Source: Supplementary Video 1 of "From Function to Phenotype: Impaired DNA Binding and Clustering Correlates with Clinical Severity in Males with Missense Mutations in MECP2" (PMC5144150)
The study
The authors express normal or mutant human MeCP2, a methyl-DNA-binding protein mutated in Rett syndrome, in cultured mouse C2C12 myoblasts. They ask how single amino acid changes in or near its DNA-binding domain affect its binding to chromatin, chromatin organisation and mobility in the nucleus.

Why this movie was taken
It is one of six live FRAP (fluorescence recovery after photobleaching) recordings, one per construct; by file order this one is the P152A substitution. Green is MeCP2_E1 P152A fused to GFP, transiently transfected. A chromocenter (a cluster of heterochromatin) is bleached with a 405 nm laser for about 200 µs and GFP is then followed with 488 nm excitation. Single panel, confocal, 512 x 512 pixels, 37 °C and 5% CO2. The methods state 25 frames before the bleach and at least 200 after, at equal intervals; a figure legend gives 108.784 ms per frame, but no clock is printed and whether this applies to the file is unsure. No scale bar.

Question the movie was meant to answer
Does GFP signal return to the bleached chromocenter, and if so how fast and how completely?

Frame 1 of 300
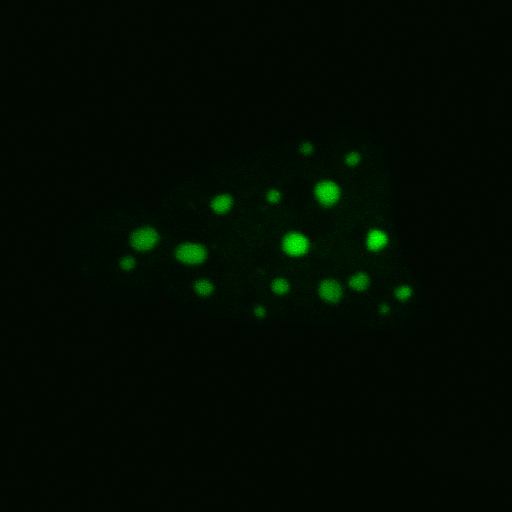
This is the nucleus of a mouse C2C12 myoblast making human MeCP2_E1 P152A fused to GFP, and the protein is strongly concentrated in about seventeen rounded chromocenters. In mouse cells these are clusters of pericentromeric heterochromatin from several chromosomes, built on AT-rich major satellite repeats that are densely methylated at CpG sites. MeCP2 recognises methyl-CpG through its methyl-binding domain, and other parts of the protein add weaker DNA and chromatin contacts. P152A alters a residue in or near that domain, yet here the mutant still accumulates on heterochromatin. The haze in the rest of the nucleus is roughly twenty times dimmer, but it spreads over most of the area, so it still holds about a third of the fluorescence in this section, some of it probably out-of-focus light. Chromocenters differ in size and brightness, probably from satellite content, clustering and how each sits in the optical section. Two of them lie in a rounded lobe at the narrow end of the nucleus, set off by a slight neck.

Accumulation does not mean the molecules are fixed. A steady bright focus could hold long-lived complexes or molecules that constantly unbind and are replaced. Bleaching GFP in one chromocenter should separate these, because signal can return only as unbleached MeCP2 arrives from elsewhere and takes over vacated sites. By the stated protocol this is a pre-bleach frame, and no chromocenter shows an obvious bleached gap, so it serves as the steady-state baseline.

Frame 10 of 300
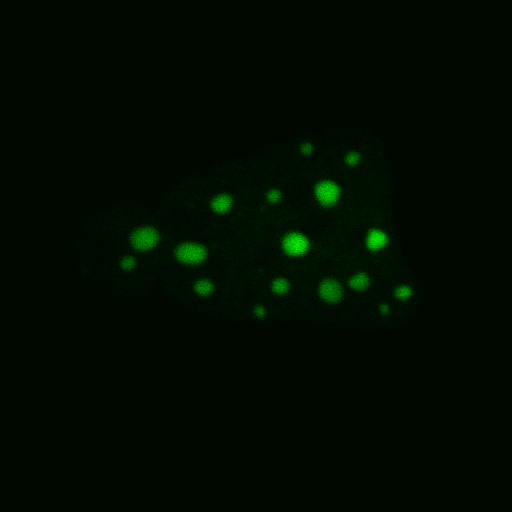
The nucleus stays at steady state: MeCP2 P152A keeps the same distribution, with all seventeen or so chromocenters holding their positions and shapes and the nucleoplasmic pool staying faint. Their brightness changes by only a few percent, some slightly up and some slightly down, and no chromocenter has yet been bleached.

Nearly constant signal means that the mutant's arrival at and departure from each chromocenter balance over this interval, about one second if the legend's frame time applies. It does not show how fast that exchange is, because one GFP-tagged molecule replacing another is invisible here. The heterochromatin clusters also barely move on this timescale, as expected for large chromatin masses in an interphase nucleus, so a later loss and return of signal in one of them could be read as molecular exchange rather than drift. Ordinary 488 nm imaging causes no obvious dimming so far, which supports using these frames as the baseline.

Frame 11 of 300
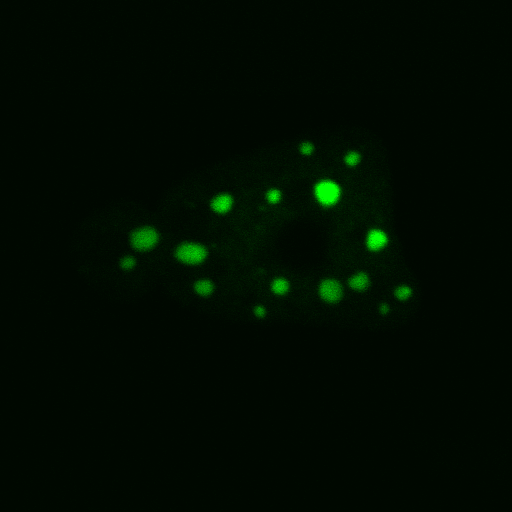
The bleach has now destroyed GFP fluorescence in the large central chromocenter, while its MeCP2 P152A molecules are presumably still on the heterochromatin, only dark. The signal falls to background between two frames, and the other sixteen chromocenters keep their places, so this is photobleaching rather than the cluster dissolving or leaving focus. The surrounding nucleoplasm also darkens, across about twice the chromocenter's width. The laser probably bleached the MeCP2 there too, and some molecules may have diffused while it fired.

Most other chromocenters brighten at the same instant, and so does the nucleoplasm. The gain is largest near the target, mainly on one side, where one small chromocenter nearly doubles and a large one saturates; it is only about 5% in the two chromocenters of the far lobe. Binding cannot do this within one frame, and a detector change would brighten every cluster alike. Stray 405 nm light probably switched GFP that had been dark into its fluorescent state. The chromocenters near the target are therefore now marked too, and their later brightness will report exchange as well as imaging loss.

No refill is visible yet. The bleach follows ten frames here, not the stated 25, so the published timing may not fit this file.

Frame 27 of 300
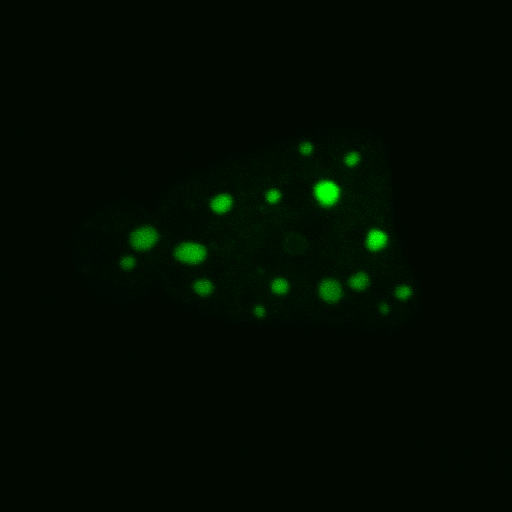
Unbleached MeCP2 P152A is now entering the bleached region, first through the nucleoplasm and then onto the heterochromatin. The dark zone around the chromocenter regains most of its haze within about five frames, so the nucleoplasmic pool is mobile and diffuses quickly. The chromocenter begins to stand out at its rim from about frame 16 and is a clear ring by frame 19, in its original place. Its centre also gains signal but lags, and by now the core holds only about 9% of its former brightness.

Refilling from the rim suggests that arriving molecules are captured by the first sites they meet, and reach the interior only through repeated unbinding and rebinding. A weaker bleach at the edge is less likely, because no ring was present just after the bleach. The slow step is therefore probably the release of dark MeCP2 and movement through dense binding sites. Meanwhile the small nearby chromocenter that gained most at the bleach is already losing that gain, while most others hold steady, so it is probably giving up fluorescent MeCP2 by the same exchange. The final extent remains open.

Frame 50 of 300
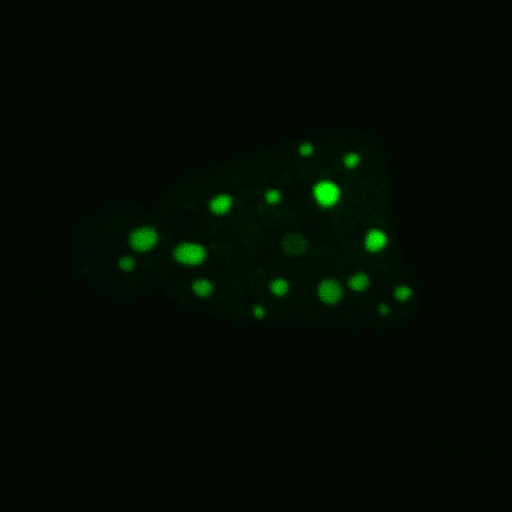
Unbleached MeCP2 P152A keeps entering the bleached chromocenter and now fills its interior. The faint ring becomes an even disc: the centre rises throughout, more steeply than the rim, and by frame 50 the two are nearly equal, although the centre was the brighter part before the bleach. This supports the earlier idea of capture at the edge followed by repeated unbinding and rebinding inward. Rim molecules merely spreading inward cannot explain it, because the whole chromocenter more than doubles in brightness. Spontaneous recovery of bleached GFP would probably not start at the rim, and newly made GFP matures far too slowly.

The core has regained only about a fifth of its pre-bleach brightness, although the nucleoplasm around it refilled long before. Diffusion to the chromocenter is therefore unlikely to be the main limit; slow release of dark molecules from heterochromatin probably is. The unbleached chromocenters do not behave alike. The small one that gained most at the bleach loses about another 10%, while those in the lobe and the neighbouring narrow part of the nucleus rise by 5–8%. Fluorescent MeCP2 may be moving from the marked clusters to the less marked ones. With no plateau yet, an immobile fraction cannot be judged.

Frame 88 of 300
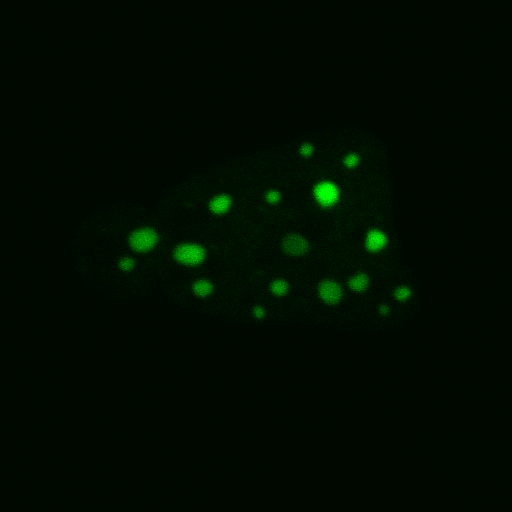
MeCP2 P152A continues to exchange at the bleached chromocenter, with fluorescent molecules steadily replacing dark ones. Its core brightens by about two thirds from frame 50 to 88, without a jump or a plateau, and reaches about a third of its pre-bleach level, still dimmer than the similar-sized weaker chromocenter nearby. At the legend's frame time, about eight seconds have passed since the bleach.

The ring is gone and the disc is now brightest in the middle again. Measured against its own baseline the gain is nearly even from edge to centre, although the centre stays somewhat behind after its late start. Molecules therefore seem to work their way inward about as fast as they enter, which makes slow unbinding the likelier limit at this stage. Mixed binding modes, some brief and some longer-lived, could also stretch out the recovery.

The chromocenter keeps its place, so its heterochromatin scaffold persists while its MeCP2 turns over. Its outline looks slightly broader than before the bleach, perhaps from the lagging core, perhaps because the laser loosened the chromatin. The small marked neighbour loses another tenth of its signal while the lobe's chromocenters gain about 6%, as expected if MeCP2 is being shared through the nucleus. Continued gain means that the remaining deficit cannot yet be called an immobile fraction.

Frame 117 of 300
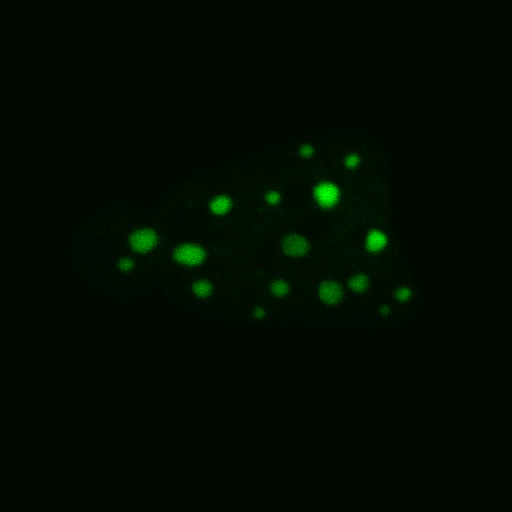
MeCP2 P152A is still exchanging at the bleached chromocenter: its core gains about another fifth from frame 88 to 117, reaches nearly two fifths of its pre-bleach brightness and stays evenly filled. The pace is slower than before. This is expected as fewer dark molecules remain to be replaced, and perhaps as the longer-lived complexes become the main ones left.

The gain is an underestimate, because every unbleached chromocenter dims in this interval, by about 5% to nearly 25%. The loss comes in steps after about frame 110 and is worst in small chromocenters, so a slight focus change explains it better than gradual 488 nm bleaching or the uptake of dark molecules. Against the other chromocenters the bleached one has gained more, but how much more depends on how focus affected each cluster.

The bleach removed roughly a tenth of the fluorescence in this section, so by itself it would leave even complete exchange a little short. The gain produced elsewhere at the bleach more than made up for that: the nucleus as a whole is about as bright as before. Lost supply therefore explains little of the remaining deficit, and dark MeCP2 still held in the chromocenter probably explains most of it.

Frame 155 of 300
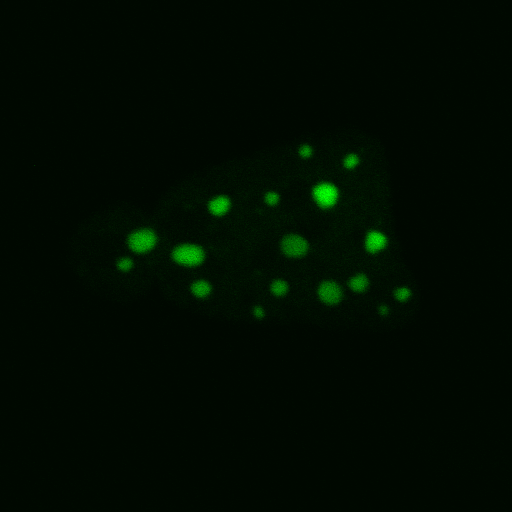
MeCP2 P152A keeps exchanging at the bleached chromocenter, more slowly but clearly: the core gains nearly another fifth from frame 117 to 155, reaches about 46% of its pre-bleach brightness and remains evenly filled. At the legend's frame time, this interval lasts about four seconds and ends nearly sixteen after the bleach. Recovery has slowed smoothly, without a break, so the faster-exchanging molecules have probably been largely replaced while slower complexes continue to turn over. Bound dark molecules are probably still leaving, with some vacancies filled by other dark molecules now circulating in the nucleus.

The unbleached chromocenters change far less, from about 8% down in the small marked one to 9% up in the lobe, so the rise at the bleached one is neither a brightness drift nor just its neighbours fading. No plateau has been reached, and slow recovery and a truly immobile fraction still look alike. Most chromocenters shift slightly together, more like whole-nucleus or stage drift than independent heterochromatin movement.

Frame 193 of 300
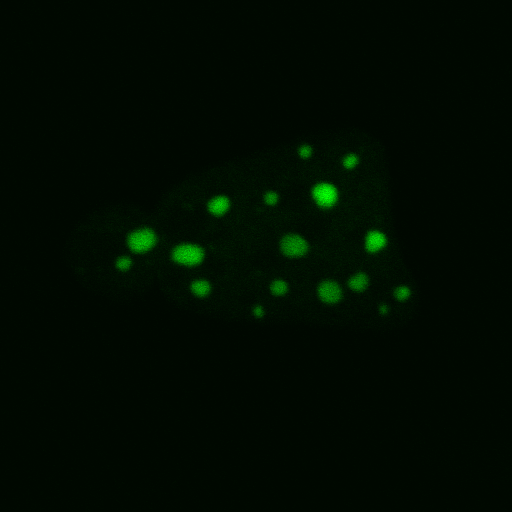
MeCP2 P152A at the bleached chromocenter is still recovering, though slowly. Its core gains about 12% from frame 155 to 193, a change small enough to miss by eye, and passes half of its pre-bleach brightness about twenty seconds after the bleach at the legend's frame time. The other chromocenters together hold their brightness, so this rise is real exchange rather than a change in focus or illumination. The earlier slowing was therefore not yet a plateau.

Dark molecules are probably still leaving one by one, and fluorescent ones take a share of the vacated sites. The smooth approach fits a bound population with lifetimes spread over many seconds, without needing a sharply separate fast pool.

The bleached chromocenter has now become slightly brighter than the nearby similar-sized, weaker one. That does not show completeness, because it was about twice as bright before the bleach. Completeness must be judged against its own baseline, so the size of any immobile fraction stays open.

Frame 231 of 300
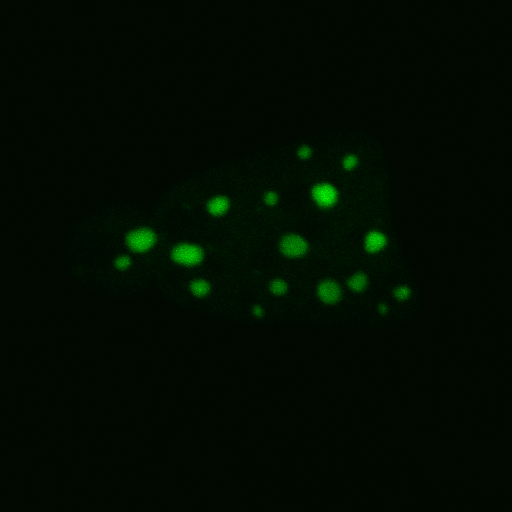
MeCP2 P152A in the bleached chromocenter is still gaining fluorescence, now by only about 6% from frame 193 to 231, which takes it to about 55% of its pre-bleach brightness 24 seconds after the bleach at the legend's frame time. The rise is real although slight, because most other chromocenters dim by a few percent over the same frames. The cluster stays evenly filled and is now clearly brighter than the similar-sized weaker neighbour.

A slower pool is therefore still refilling. What remains dark is probably mostly MeCP2 in long-lived complexes, since the unbleached chromocenters on average are at or slightly above their starting brightness and so supply has not run short. Slow gain partly hidden by 488 nm bleaching is likely, given the mild fading elsewhere.

The unbleached heterochromatin clusters keep their sizes and arrangement apart from a slight shift, mostly shared, that draws the array a little narrower across the nucleus. MeCP2 turnover has not visibly reorganised them.

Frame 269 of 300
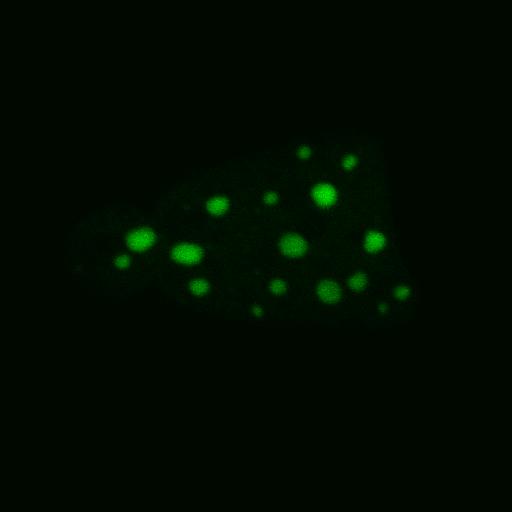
MeCP2 P152A at the bleached chromocenter creeps upward again, by about 6% from frame 231 to 269, to about 58% of its pre-bleach brightness some 28 seconds after the bleach at the legend's frame time. The other chromocenters on average fade by one or two percent, so exchange is still adding fluorescent molecules, close to the limit of what single frames can show. The remaining dark pool must exchange slowly. The unbleached clusters keep their shapes and arrangement.

The faint MeCP2 haze narrows beside the two chromocenters in the far lobe, so the lobe could be a separate, touching nucleus. Their behaviour argues against that. They gained almost nothing at the bleach, yet have brightened by about a third since, along with the haze around them, and still gain 3–4% here while most others fade. Fluorescent MeCP2 is probably still reaching them through the neck from the brightened part of the nucleus. A slow focal tilt could mimic this, although their outlines have not changed in size. They are therefore poor controls for imaging loss.

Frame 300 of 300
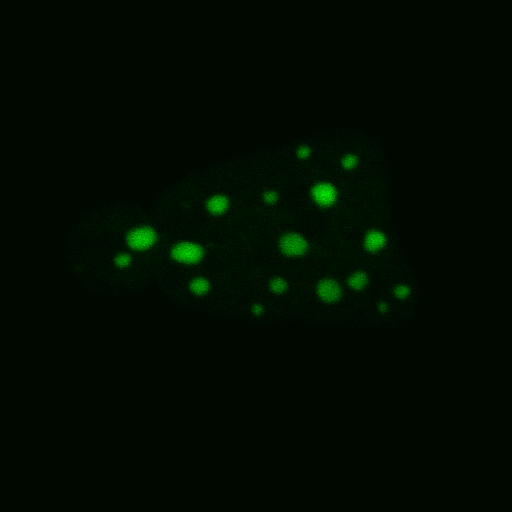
MeCP2 P152A ends the recording with its first truly flat interval: from frame 269 to 300 the bleached chromocenter changes by less than 1%, about 31 seconds after the bleach at the legend's frame time. The other chromocenters change by a few percent in both directions, so thirty frames are too short to prove a plateau. The only movement is a shift of under a pixel that nearly all clusters share.

So the signal does return, substantially but incompletely. The core regains about 58% of its pre-bleach brightness, whereas the unbleached chromocenters end on average close to their own starting levels, so fading and lost supply cannot account for the whole deficit. Two thirds of the return comes within about twelve seconds and 90% within about twenty-one, if that frame time applies. The mutant therefore concentrates on heterochromatin through binding that is continually renewed, while the chromocenter itself persists, slightly broader than before. The early refilling of the nucleoplasm suggests that unbinding and rebinding, rather than free diffusion, set most of this pace.

A sizeable slowly exchanging fraction probably remains. In other mouse cells wild-type MeCP2 also recovers incompletely even after six minutes (PMC11079052). Whether P152A loosens MeCP2's hold on chromatin requires the same corrected measurement on the normal protein, across many nuclei.

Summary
MeCP2 P152A concentrates on methylated pericentromeric heterochromatin, with roughly a third of the fluorescence spread thinly through the nucleoplasm. Seventeen chromocenters stay steady through frame 10, and by frame 11 the large central one has lost its GFP fluorescence. In the same frame most other chromocenters brighten, most strongly near the target, probably because stray 405 nm light activates GFP that had been dark. At the legend's uncertain frame time, the surrounding nucleoplasm regains most of its haze within about half a second. Unbleached MeCP2 stands out at the chromocenter rim from about frame 16 and evens out across the interior by about frame 50. Recovery then slows smoothly: two thirds of the return is in by frame 117 (11–12 s), four fifths by frame 158 (16 s) and nine tenths by frame 205 (21 s). It is flat only after about frame 269 (28 s).

The chromocenter persists while its protein is replaced. MeCP2 probably binds, releases and is recaptured many times, with release and rebinding rather than free diffusion setting most of the pace.

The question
Yes, signal returns, over seconds, and incompletely within the recording. Half the eventual gain is in by about frame 82, nearly 8 s after the bleach. The core ends at about 58% of its pre-bleach brightness, brighter than the weaker similar-sized neighbour, which it overtakes near frame 176.

The other chromocenters end on average near their starting brightness, and total nuclear fluorescence is almost unchanged, so the deficit is not mainly imaging loss or fluorescence removed by the bleach. A slowly exchanging MeCP2 pool probably explains much of it. The exact correction is uncertain, because the 405 nm gain was uneven and a focus shift dimmed every unbleached cluster around frames 110–124.

In the paper's single wild-type recording the target returns to a similar raw level, about 53% by frame 300. One cell each cannot show whether P152A differs. In other mouse cells wild-type MeCP2 takes roughly 75–105 s to reach 50% and stays incomplete beyond six minutes (PMC11079052).

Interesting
1. MeCP2 returns at the rim before the interior. This could mean capture and rebinding in dense heterochromatin, or a more exchangeable surface layer. The pattern is clear, its cause only moderately so. Half-bleaching a chromocenter, beside a non-binding GFP control, would separate internal mixing from entry.

2. The flash marks MeCP2 outside the target, giving a second view of exchange. A small neighbour nearly doubles at the bleach and loses half that gain within about five seconds. The two chromocenters in the far lobe, barely touched by the flash, gain nearly 40% by the end without changing size. Fluorescent MeCP2 probably spreads to them, so the lobe is probably part of the same nucleus. A similar exchange of brightness in the wild-type recording supports this; focal tilt could contribute. Confidence is moderate. Photoactivatable MeCP2, with Z-stacks, would test it.

3. The bleached chromocenter ends about 16% larger in outlined area, while unbleached ones change little; the wild-type target broadens more. The laser may loosen heterochromatin, or a lagging core may flatten the profile. Confidence is low to moderate. A separate DNA or histone marker would decide.

4. The chromocenter array lengthens by about 1% along the nuclear long axis and narrows by about 3% across it. Cytoskeletal force or cell movement might deform the nucleus; tilt could mimic this. Confidence is low to moderate. Three-dimensional tracking with and without actomyosin inhibition, plus unbleached controls, would tell.

